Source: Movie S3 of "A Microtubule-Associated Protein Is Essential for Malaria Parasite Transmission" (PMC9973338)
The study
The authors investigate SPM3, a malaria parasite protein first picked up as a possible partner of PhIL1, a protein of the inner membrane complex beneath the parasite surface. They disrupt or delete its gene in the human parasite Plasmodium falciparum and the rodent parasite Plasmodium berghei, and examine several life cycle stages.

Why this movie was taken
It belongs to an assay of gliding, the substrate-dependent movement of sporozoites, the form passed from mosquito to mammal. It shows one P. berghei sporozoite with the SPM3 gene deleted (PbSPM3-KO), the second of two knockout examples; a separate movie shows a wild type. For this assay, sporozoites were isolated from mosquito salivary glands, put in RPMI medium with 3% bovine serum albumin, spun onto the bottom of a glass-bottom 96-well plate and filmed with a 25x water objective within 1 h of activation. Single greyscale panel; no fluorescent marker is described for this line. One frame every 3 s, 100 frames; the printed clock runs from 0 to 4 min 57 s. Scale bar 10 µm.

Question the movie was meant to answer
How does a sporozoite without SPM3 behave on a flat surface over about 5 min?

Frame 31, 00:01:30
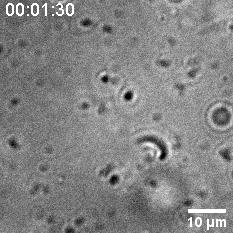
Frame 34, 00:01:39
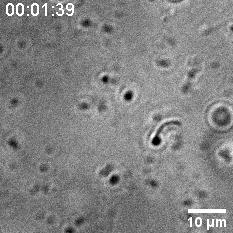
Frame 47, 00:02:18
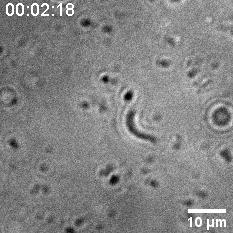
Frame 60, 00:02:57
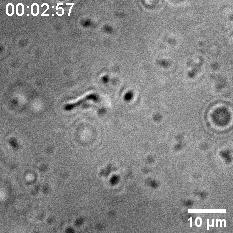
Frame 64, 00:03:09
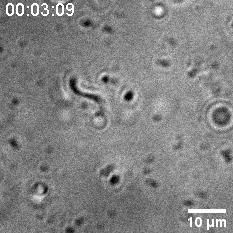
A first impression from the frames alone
The cell repeats a step, headstand and flip cycle, standing up about every 20-60 s. Seen: the crescent collapses to a dense end-on spot at about 01:33, 02:30, 02:51, 03:30, 03:51, 04:12 and 04:39, roughly 57, 21, 39, 21, 21 and 27 s apart. Each time it falls back onto the glass, often on the other side of the spot and with its curve mirrored. Six of the seven headstands follow a short advance along the arc within about 6 s. The 03:30 headstand follows a stall, so a step is not strictly required. Several falls go against the drift of suspended particles. Established: wild-type sporozoites on flat glass mostly circle and can wave around one attached end. Inference: the front contact holds while contacts behind it fail, so motor force or stored bending levers the cell upright and somersaulting becomes a crude way of moving. The headstand may also be a normal tip-first posture that is usually transient but over-used here. One cell cannot link this to SPM3.

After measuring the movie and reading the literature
Mutant malaria parasite glides by repeatedly flipping over
In this movie a malaria parasite lacking the protein SPM3 tips upright seven times in five minutes and topples onto new ground each time; this fits the "helical" movement that the source paper already reports for most of its attached mutants, better than a headstand on a stuck front tip.

Which end of the cell lifts, and what drives it, could not be settled: the movies have no depth information, apical marker or inhibitor control.

Sporozoites on glass normally lie on one side and circle counterclockwise. The one wild type filmed (Movie S1) does so throughout, never shorter than 13.8 µm and bowed counterclockwise in 99 of 99 steps.

The SPM3 knockout in Movie S3 behaves much as the first reader said. After about 90 s of mostly stalling it becomes an end-on spot seven times, about 20-60 s apart, and topples back. The only other knockout movie, S2, shows about five such episodes by eye, two of them less clear. Debris stays put and frames are not duplicated, so this is not an optical artefact. Two details need trimming. Clear mirroring occurs in 2 of 7 landings, with a straight or S-shaped body in 3 more. Only one fall clearly opposes the particle drift.

The stuck-front headstand fits less well. In 7 of 7 landings the spot lies near the trailing end of the next arc, and the cell glides away from it. A nose at the pivot would mean tail-first gliding after every flip, whereas the authors' apical arrows in Fig 4G show apical-first travel around an upright frame in S2. My preferred reading is that the nose rises, the body follows through a contact passing rearward, and the nose comes down ahead. The tail closes in at gliding speed in 8 of 10 steps, and S2's leading end looks out of plane. But the front slows on entry, as a stuck front would; two tail steps were slow; the S2 line profiles at frames 11-12 failed to show a lifted front; and main-movie contrast does not separate the two ends. I put helical gliding at about 70%.

The nearest known results are the source paper itself and Toxoplasma. Tachyzoite helical gliding is a clockwise arc with roll, apical lift and flip. The source paper calls the knockout movement helical, compares it to tachyzoites, pictures the upright frame in Fig 4G, and plots helical as the main knockout class in Fig 4F, with a small wild-type class. That small class supports the reader's alternative that this is a normal posture used too often.

The finding is real but is the paper's own result under another name. What remains is the timing and geometry in one cell, and a clockwise sense measured in one knockout and judged by eye in a second. A role for SPM3 in choosing the gripping side is untested.

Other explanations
1. First reader's version: the front contact holds while rear contacts fail and the cell stands on its nose, then continues tail-first with reversed polarity (about 20%). For: the projected front slows or stops on entry, and main-movie contrast does not exclude it. Against: it needs tail-first gliding after 7 of 7 flips, since the cell moves away from the pivot each time, and the authors' apical arrows show apical-first travel in S2. They do not mark Movie S3's cell.

2. Over-used normal posture (compatible with the best explanation; the reader's own alternative). For: Fig 4F has a small wild-type helical class. Not testable in one wild-type movie.

3. Passive lifting by flow or swinging of a tethered cell (about 8%). For: drift is present, 4 of 7 falls go with it, and fast swings follow some landings. Against: directed clockwise advance between stands, and the fall at frame 72 opposes drift. Flow pulses frame by frame were not tested.

4. Focus or frame artefact (below 2%). Against: surface debris unchanged, no duplicate frames.

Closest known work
Nearest: PMC9973338 (source, opened): same assay, same behaviour, named helical, counted and pictured. Left as new: only cycle timing, pivot-to-trailing-end geometry and arc sense in this one cell.

PMC3906025 (TgPHIL1, opened): summarises Toxoplasma helical gliding as a clockwise arc with 180° rotation about the curved long axis, apical lift, and a flip back onto the left side; circles are counterclockwise. Same sequence; differs in species and in being normal there.

PMC11631758 (opened): Toxoplasma helical gliding starts from left-side contact, circular from right-side contact; no SPM3.

PMC3402405 (IMC1h knockout, opened): mutant sporozoites meander and leave focus, 9% of wild type glide clockwise; no stand-and-flip cycle in the passages read.

PMC5438254 (LIMP, opened): limping from failed rear detachment, and a normal flip onto one side during attachment; no repeated flips in the passages read.

PMC3323635 (Babesia, opened): helical-like gliding with axial rotation.

PMC10499027: tried, not in the open collection.

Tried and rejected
Arc-advance speed as a handedness score: 38 clockwise and 12 counterclockwise steps above 0.3 µm/s; most large counterclockwise steps were swings or rolls after landing, so I used body bow instead. Automated tracking of S2: unreliable because focus drifts and other cells enter; events counted by eye. Line profiles at S2 frames 11-12 for front lift and contrast of the two ends in the main movie: did not decide which end is up. Flow as trigger: only medians around each event, and only one fall clearly opposes drift. Searches turned up no other sporozoite mutant described with this cycle, from titles and openings and the papers opened.

